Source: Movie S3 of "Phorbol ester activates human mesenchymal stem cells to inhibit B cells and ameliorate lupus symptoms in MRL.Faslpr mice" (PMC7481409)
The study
The authors prime human bone marrow-derived mesenchymal stem cells (hMSCs) with phorbol myristate acetate (PMA), wash it out, co-culture them with human blood B cells (hB cells), and test how the two cell types affect each other in culture and in lupus-prone mice.

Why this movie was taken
It is a live test of the role of PD-L1, a ligand of the receptor PD-1, in the co-culture. Panel A (left): PMA-hMSCs transfected with negative control siRNA, plus hB cells. Panel B (right): PMA-hMSCs transfected with PD-L1 siRNA, plus hB cells. The hMSCs are adherent; the hB cells are non-adherent. Grey is phase contrast. Green is CellEvent Caspase-3/7 reagent, which becomes fluorescent on DNA when caspase-3/7 is active; the authors count green cells as apoptotic. Imaged for 24 h, every 5 min (supplement) or 10 min (methods), 10x objective. No clock or scale bar is visible in the frames supplied.

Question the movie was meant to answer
Does caspase-3/7 signal appear in the co-cultures, in which cells and when, and does it differ between the two panels?

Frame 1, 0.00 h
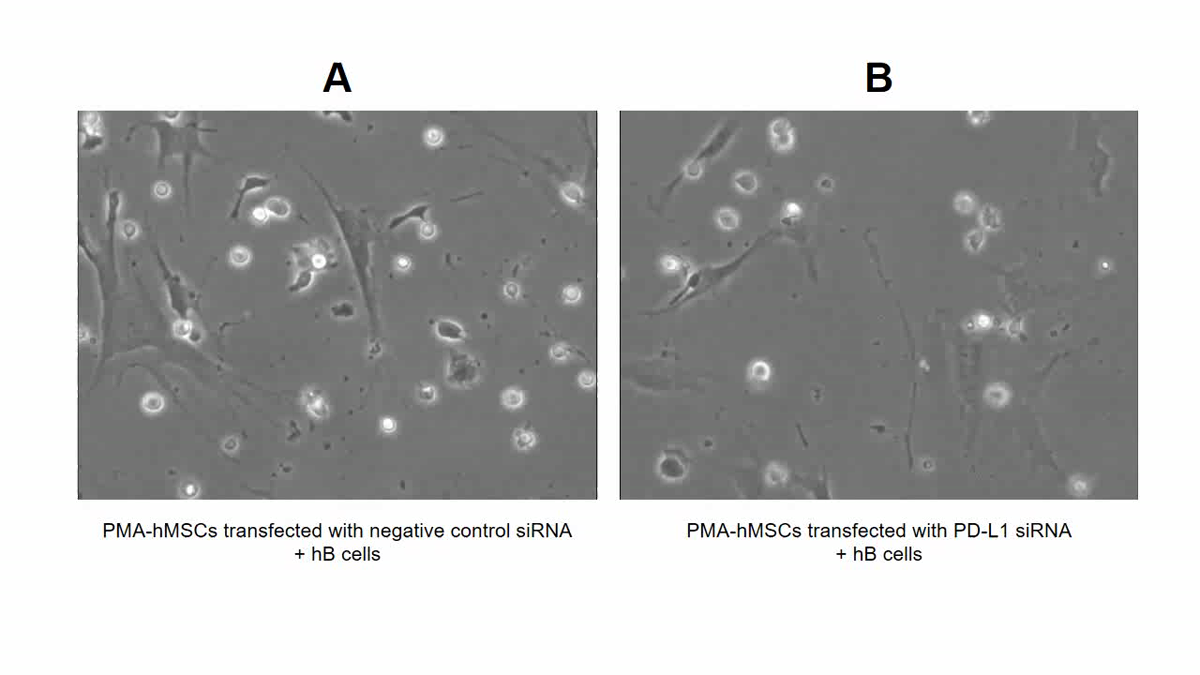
Two human cell types share each dish here, and the test is whether PD-L1 on one helps decide if the other lives. The PMA-hMSCs are stromal cells that grip the substrate; they lie flat and dark in phase, some broad with several processes, others drawn into long spindles. The hB cells do not spread, so they sit as small, round, phase-bright bodies, some free and some touching an hMSC. That contact matters because PD-L1 is mainly a membrane ligand. In lymphocytes, PD-1 bound by PD-L1 recruits the phosphatase SHP-2 and damps antigen-receptor signalling. PD-1 is not a classical death receptor, so any route from it to caspase-3/7 would probably be indirect, through lost survival signals.

At the start, neither co-culture shows caspase-3/7 reporter signal, so no cell has detectable executioner caspase activity yet. The cells are not all pristine: a few granular, irregular clusters and dark fragments, mostly in the control dish, may be stressed or already dead cells. Some compact dark cells with short processes cannot be assigned by shape alone. The control field also holds more round cells than the PD-L1 siRNA field, so later comparisons should use the fraction of cells that turn positive. Knockdown itself cannot be seen here.

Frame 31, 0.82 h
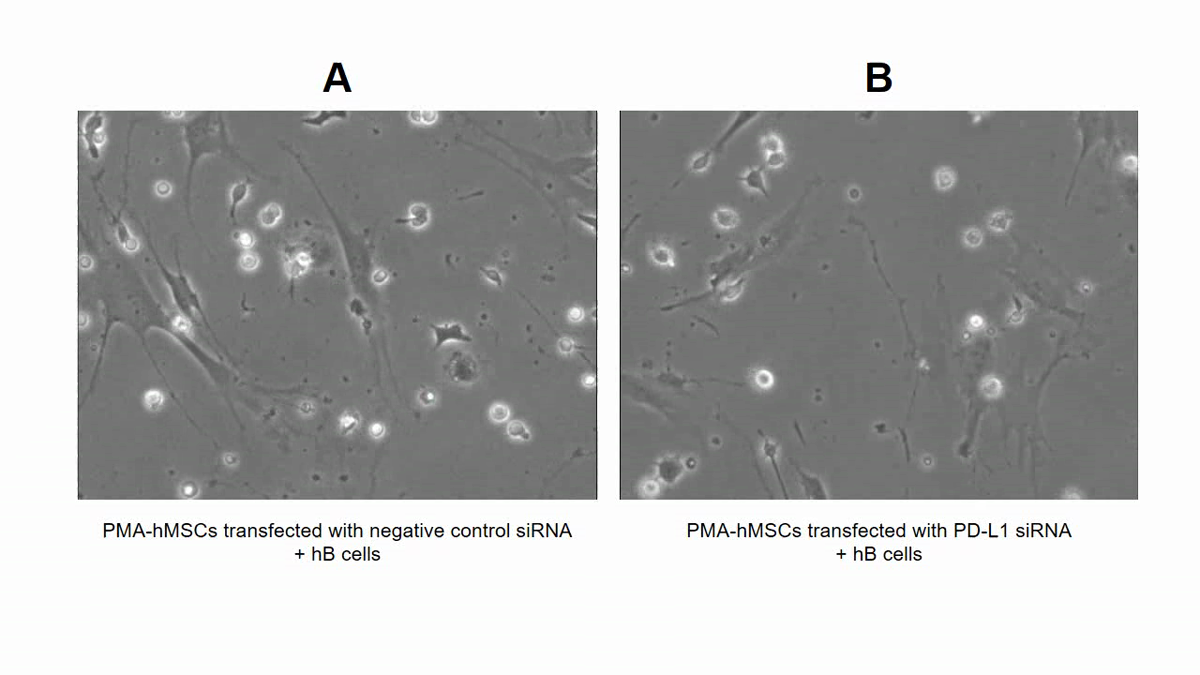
The co-culture is still in a phase of movement and contact, and executioner caspases have not clearly switched on in either dish. One round cell beside the granular remnant in the control has a slightly tinted centre, too faint to call positive.

The hMSCs are remodelling their adhesions: in the control, the central spindle lengthens its lower end, while in the PD-L1 siRNA dish a dark, narrow hMSC flattens and broadens. Such spreading probably reflects actin-driven protrusion and argues against their dying. A round cell reaches the central control hMSC by about 0.27 h and stays against it, shifting along its edge. That gives membrane ligands time to engage, though binding is unseen.

Some compact cells also change shape within minutes. A smooth oval control cell becomes star-shaped, and in the knockdown dish a round cell appears to put out spikes. Roundness alone therefore does not identify an hB cell, as my first note implied; these could be activated lymphocytes, contaminating myeloid cells or small hMSCs.

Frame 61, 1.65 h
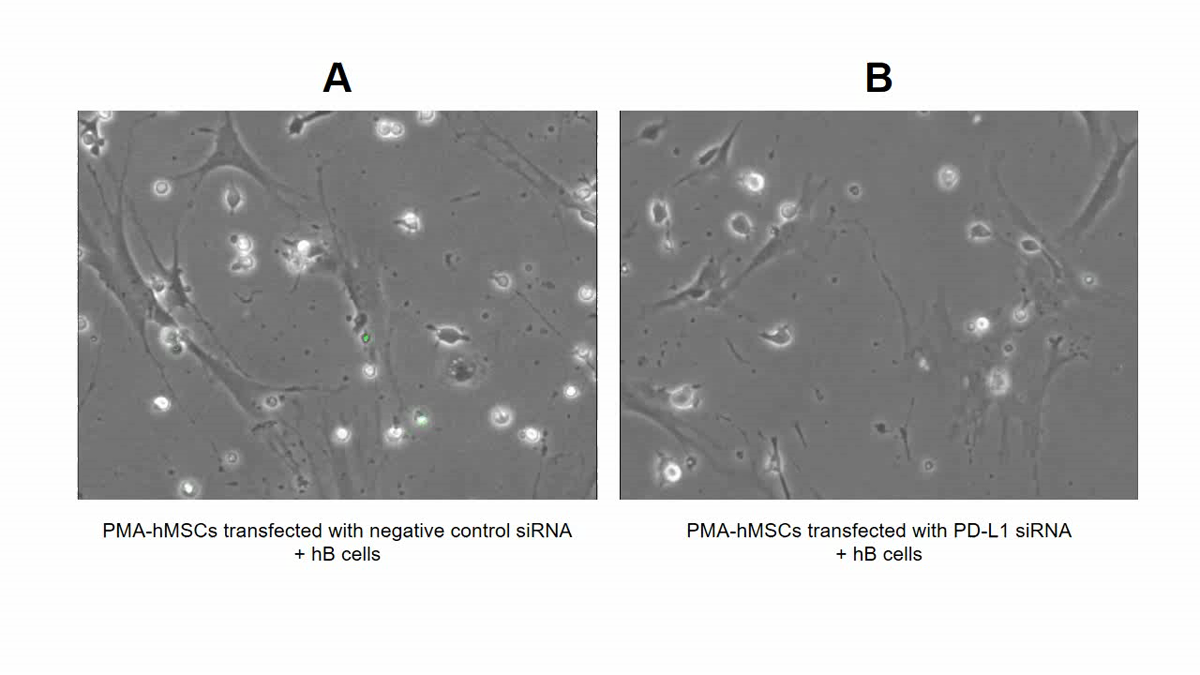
Executioner caspases have now switched on in the control dish. The first clear signal is a small body beside the dark bodies at the lower end of the central hMSC, positive from about 1.1 h; it could be a shrunken attached cell or an apoptotic fragment. The round cell near the granular remnant, which I had called too faint, follows: weakly positive from about 1.2 h and clearly by 1.5 h, as it drifts away from the remnant. Its earlier tint was probably the onset. It looks like an hB cell and has no obvious hMSC contact, though its earlier history is unknown. The central hMSC itself stays spread, and its round neighbour slides past along its edge, unlabelled.

No cell is clearly positive in the PD-L1 siRNA dish. There, a round cell leaves the flattened hMSC and elongates as it moves away, so contact can be brief. Other compact cells also elongate, probably through actin-driven polarity.

Two signals against none is too few to credit PD-L1; death this early could reflect damage from cell preparation.

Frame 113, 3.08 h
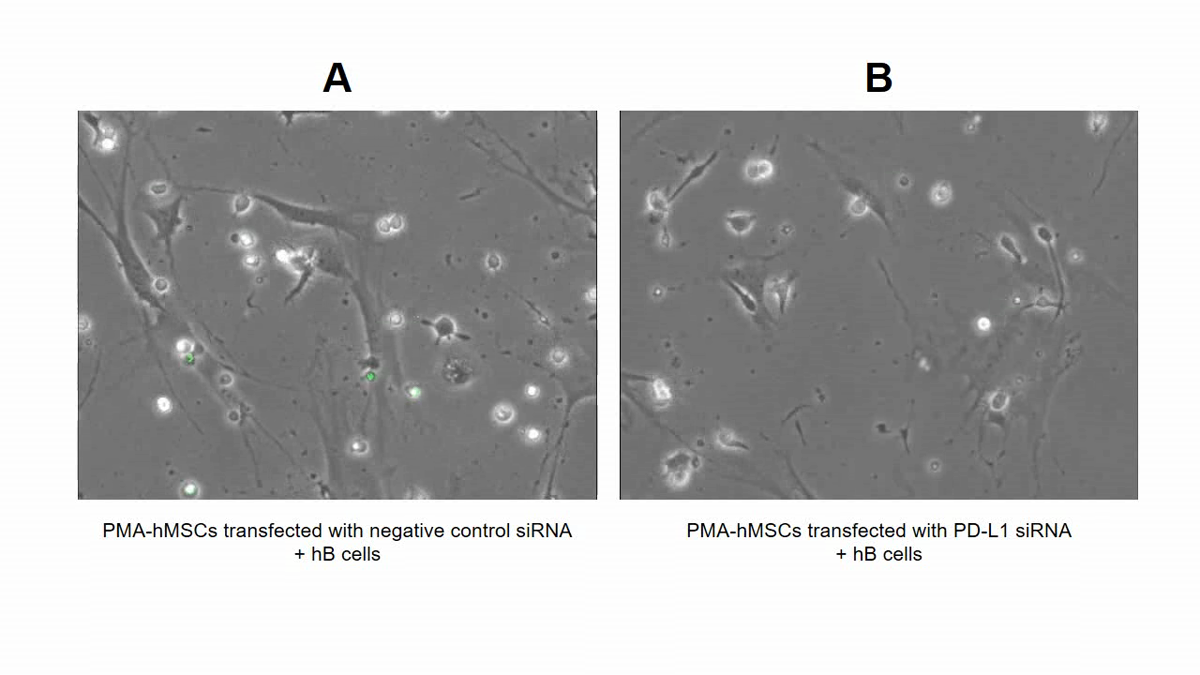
Caspase activation is spreading slowly in the control dish, while the PD-L1 siRNA dish still has no clearly positive cell. By about 2.0 h a third signal appears at the edge of a round cell resting on the long left-hand hMSC. It could mark that cell or a smaller dying neighbour. A round cell near the bottom edge becomes tinted from about 2.3 h and keeps its signal, making four.

The two earlier signals persist, as expected once cleaved reporter is bound to DNA. The positive round cell that began near the granular remnant has drifted toward the lower central hMSC. The small positive body travels with the dark bodies at that hMSC's advancing lower end, so it is probably stuck to the hMSC; engulfment is possible but unseen. A round cell touches this body near 2.1 h, then moves up beside the hMSC, still unlabelled.

The hMSCs stay motile: a multipolar control cell becomes a long spindle, and a knockdown hMSC migrates with a round cell that stays unlabelled. Contact alone therefore does not quickly trigger caspases, and counts remain too low to credit PD-L1.

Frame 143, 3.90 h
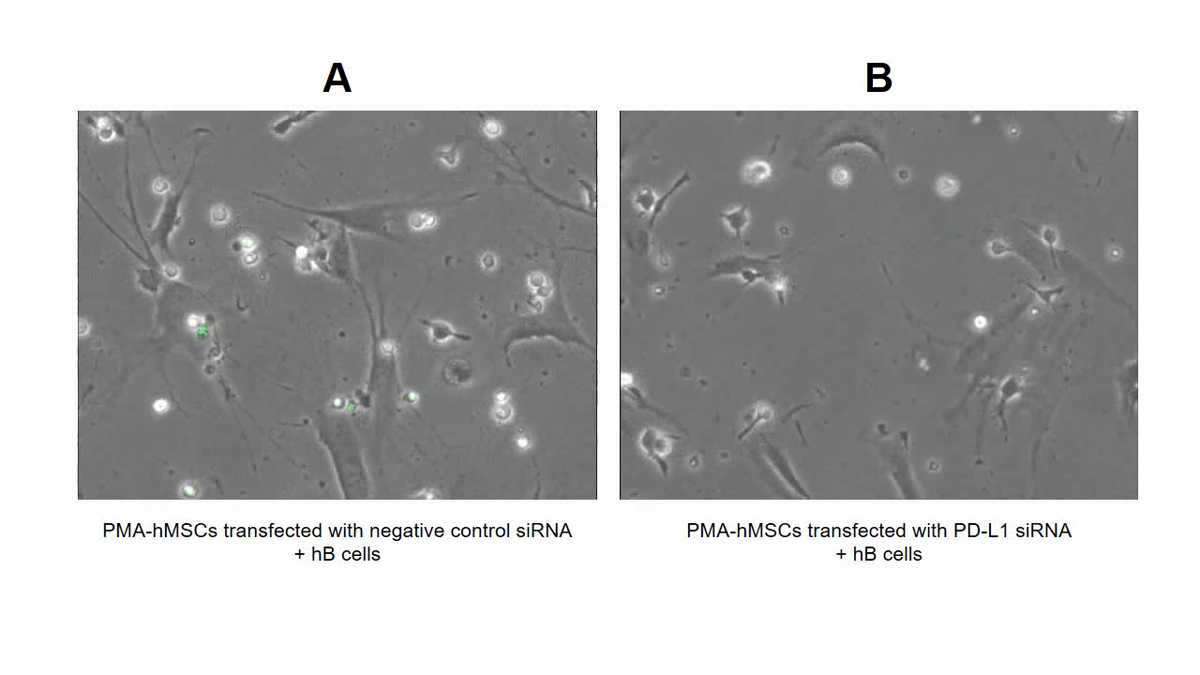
Caspase activation keeps spreading slowly in the control dish, where a round cell in the pair left of the central cluster becomes faintly caspase-3/7-positive from about 3.6 h, the fifth signal. The bottom-edge cell keeps its signal. Another round cell reaches the small positive body and stays unlabelled. The positive cells look like hB cells, and the new one has no obvious hMSC contact, so a soluble factor, earlier contact or pre-existing damage could each explain it.

Contact still looks dynamic. Near the central control hMSC, a round cell elongates around 3.5 h, rounds up again and ends against that hMSC, unlabelled. Such shape cycling suggests active actin remodelling in a living cell.

The knockdown dish stays negative. There, the upper hMSC broadens into a crescent, probably by lamellipodial protrusion, while its round companion separates unlabelled. The hMSCs in both dishes keep migrating, so death is selective so far. The dishes are diverging, but unequal cell numbers still weaken a PD-L1 reading.

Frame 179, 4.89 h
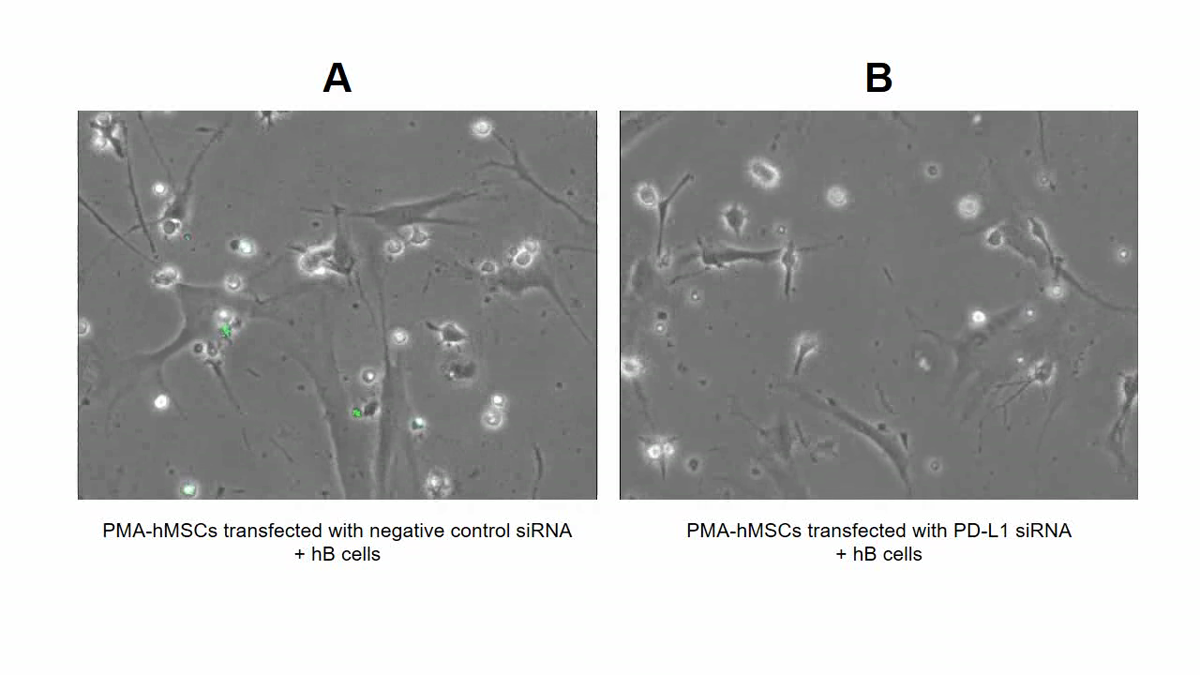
Caspase-3/7 activation continues in the control dish mainly in cells already committed, with few new ones. The round cell of the left pair stays faintly positive. The positive cell now beside the lower central hMSC is the one that switched on near the granular remnant by 1.5 h and has since drifted over, so it is not an extra death. A tiny signal near the upper-left hMSC, from about 4.2 h, is probably a fragment of a dead cell.

The round cell that touched the small positive body moves away unlabelled. It and the central hMSC's neighbour come together near 4.2 h, then part, both still negative. The central hMSC extends past the positive body and its dark companions, leaving them between two hMSCs. That weakens both firm attachment and engulfment.

The PD-L1 siRNA dish remains clearly negative while its hMSCs migrate and spread: the crescent-shaped one leaves the field, and another stretches into a long diagonal cell. Healthy-looking stroma in both dishes suggests selective death of round cells, but the few events still cannot isolate PD-L1's effect.

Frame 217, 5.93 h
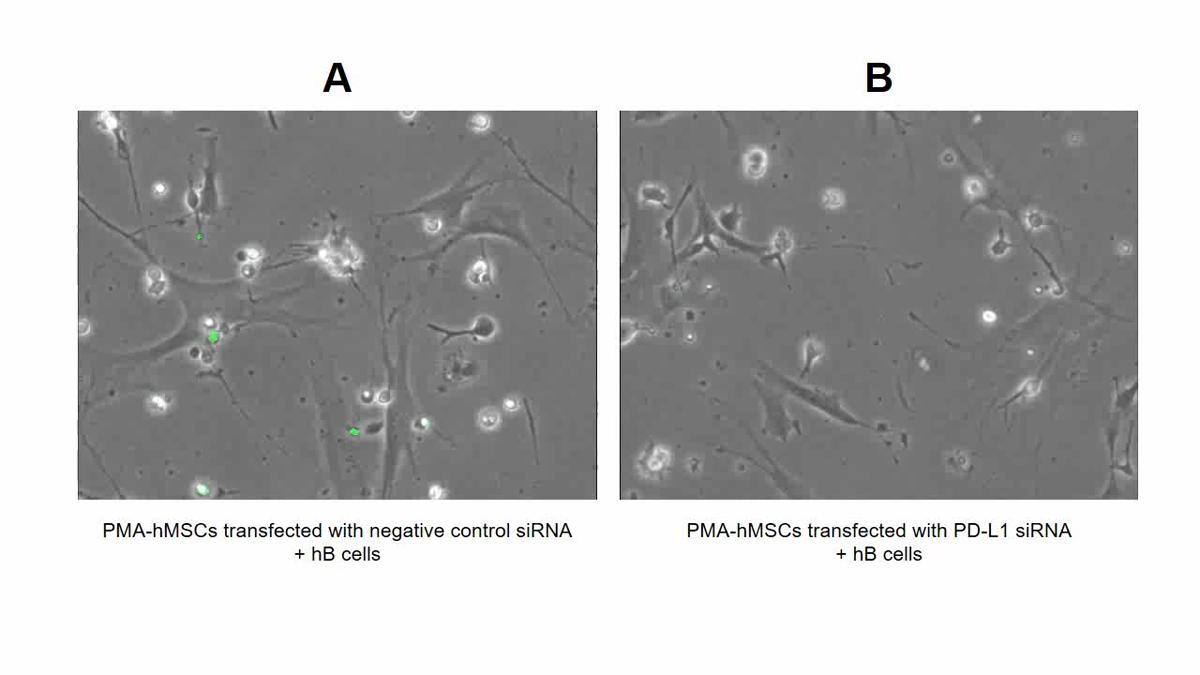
Caspase-3/7 activation in the control dish has almost stalled, with no convincing new positive cell, while contact and migration go on. The small positive body, the round cell beside the lower central hMSC, the bottom-edge cell and the material on the left-hand hMSC keep their signals. The left-pair cell's tint is no longer clear; focus or cell movement could explain the loss.

The right-hand control hMSC throws out a long process, then arches into a broad crescent, leaving its round companions behind, unlabelled. Another round cell slides down the central hMSC for about an hour, briefly elongating, and meets a neighbour, still negative. Even prolonged contact thus need not activate caspases within this interval.

A third round cell joins the central cluster, which becomes irregular and spiky as the neighbouring hMSC withdraws. That could be aggregation, contraction or stress; without reporter signal it is not evidence of apoptosis. A compact control cell grows a stable forked process, unlike a resting B cell.

The PD-L1 siRNA dish stays negative as its hMSCs remodel.

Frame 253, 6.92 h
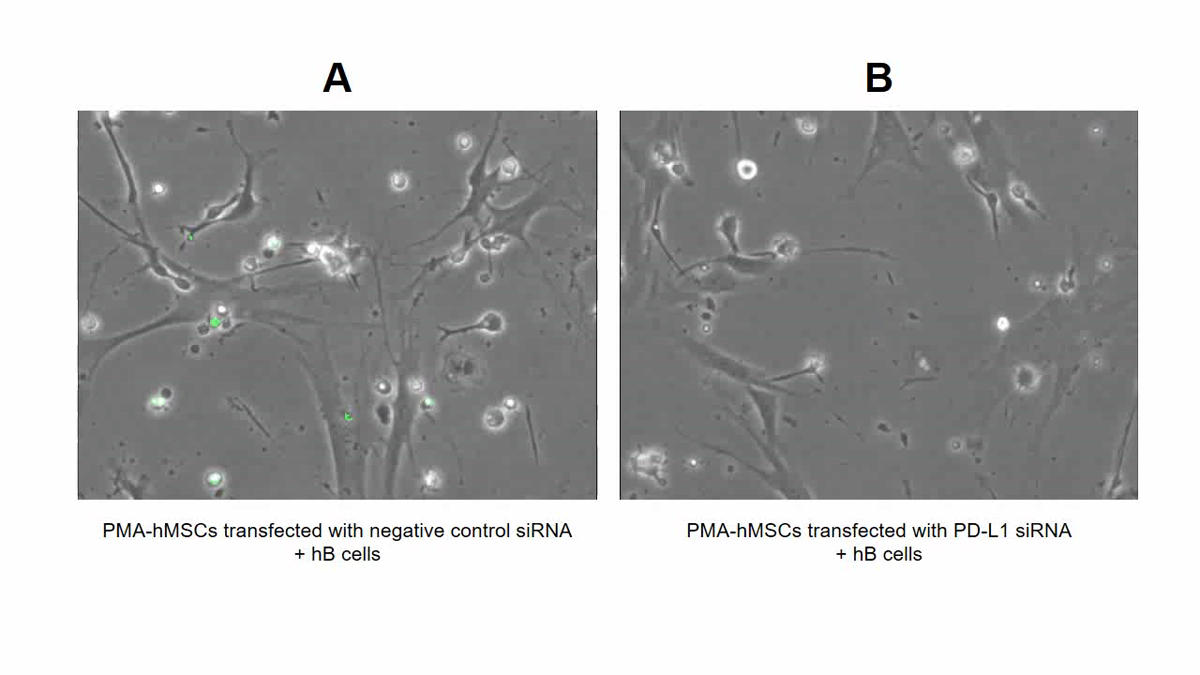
Caspase-3/7 activation resumes slowly in the control dish. The left-pair round cell beside the central cluster is clearly tinted again from about 6.26 h and stays so, making my doubt at 5.93 h probably too strong. A second round cell, paired with a dark body at lower left, also becomes distinctly positive by about 6.6 h. Neither has an obvious spread hMSC against it, so a diffusible signal, earlier contact or prior damage all remain possible.

Contact again fails to predict quick death. A round cell crosses the central hMSC, brushes the positive cell beyond it and stays unlabelled. Another leaves the right-hand hMSC, also negative, while round cells at the left hMSC stretch along it, probably through active adhesion. The small positive body separates from its dark companion and comes to overlie a broadening hMSC; surface attachment or uptake could explain this.

The PD-L1 siRNA dish has no convincing signal while its hMSCs migrate: a dark body beside the left-hand hMSCs is faintly tinted on and off between about 6.3 and 6.9 h, too weak and brief to count as caspase activation. One cell there rounds up tightly by about 6.76 h, perhaps detaching or preparing to divide.

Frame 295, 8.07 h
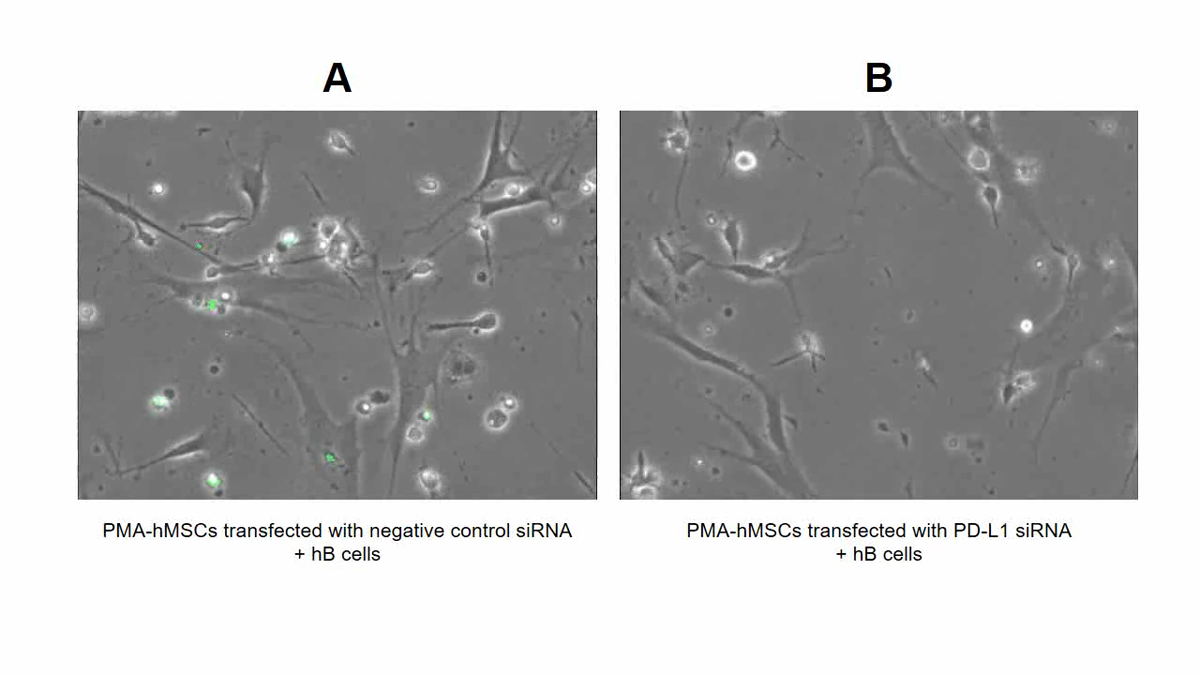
Caspase-3/7 activation in the control dish has paused again: the same seven signals, including the tiny fragment by the long left-hand hMSC, persist and no new cell convincingly joins them. Activation so far comes in scattered single events, not as a synchronous wave.

The living cells still handle the dying ones. An unlabelled round cell stays beside the positive cell at the lower central hMSC while the pair turns, moves up by about 7.7 h, then slides back down together. They are probably stuck together, with the live cell or hMSC pulling; over an hour of contact does not activate caspases in the partner. The small positive body shifts downward with its broad hMSC, which strengthens attachment or uptake without separating them.

Another unlabelled round cell elongates along an hMSC process, and the central cluster loosens into distinct cells, weakening my stress reading.

The PD-L1 siRNA dish remains negative: its diagonal hMSC lengthens, a round cell at right becomes irregular and elongated, and no division is evident.

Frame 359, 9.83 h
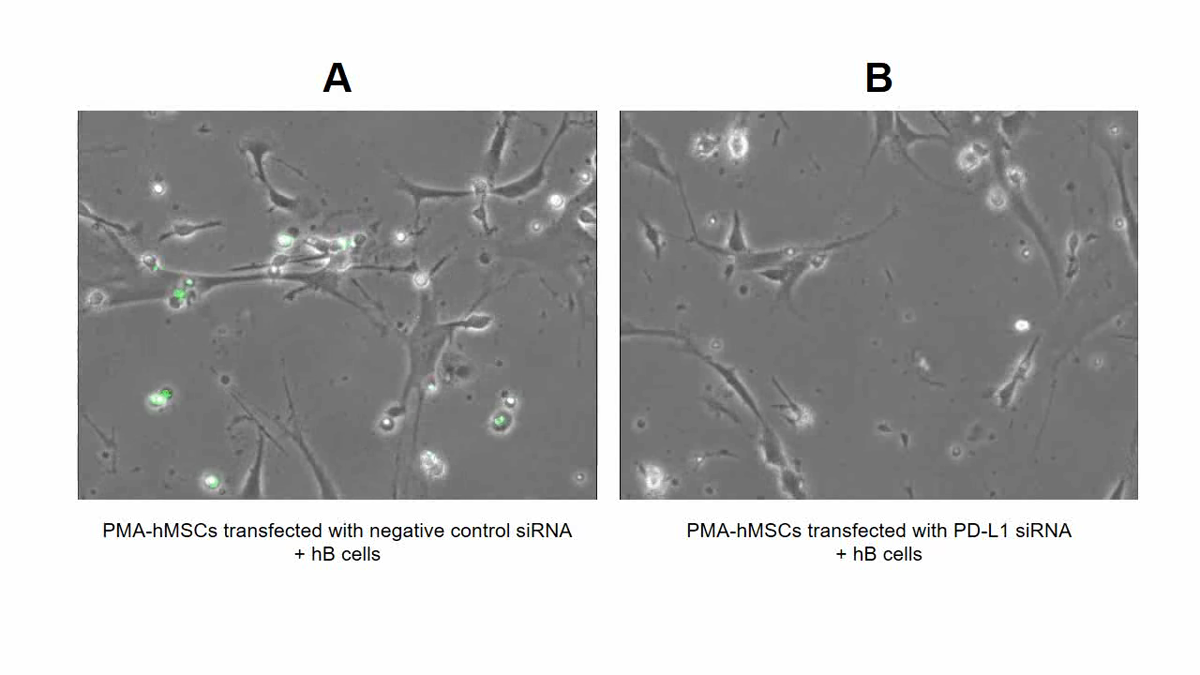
Caspase-3/7 activation resumes in the control dish, still cell by cell but over a short span. The dark companion of the lower-left positive cell turns positive from about 8.5 h, so two touching cells now die hours apart. A round cell in the right-hand pair goes from unlabelled at 8.65 h to clearly positive by 8.95 h and stays so without a spread hMSC against it, so any hMSC effect there would probably be soluble or delayed. The bright small neighbour of the positive cell on the left-hand hMSC also becomes tinted by about 8.95 h, and a signal appears at the right end of the central cluster by 9.5 h as its cells flatten along the hMSC. Crowding hides which cluster cell is dying. A dark body below the right-hand hMSC is positive only from about 8.7 to 9.2 h and then sits there unlabelled, so reporter signal can be lost without the body leaving.

The broad lower hMSC carries the small positive body with it out of the field by about 9.1 h, further favouring attachment or uptake, and stays spread throughout. The positive cell beside the lower central hMSC parts from its round partner and is near the granular remnant by 9.83 h, probably loosely attached.

The PD-L1 siRNA dish remains negative while its hMSCs migrate. The gap widens, consistent with a PD-L1 contribution, but one sparser field cannot establish it.

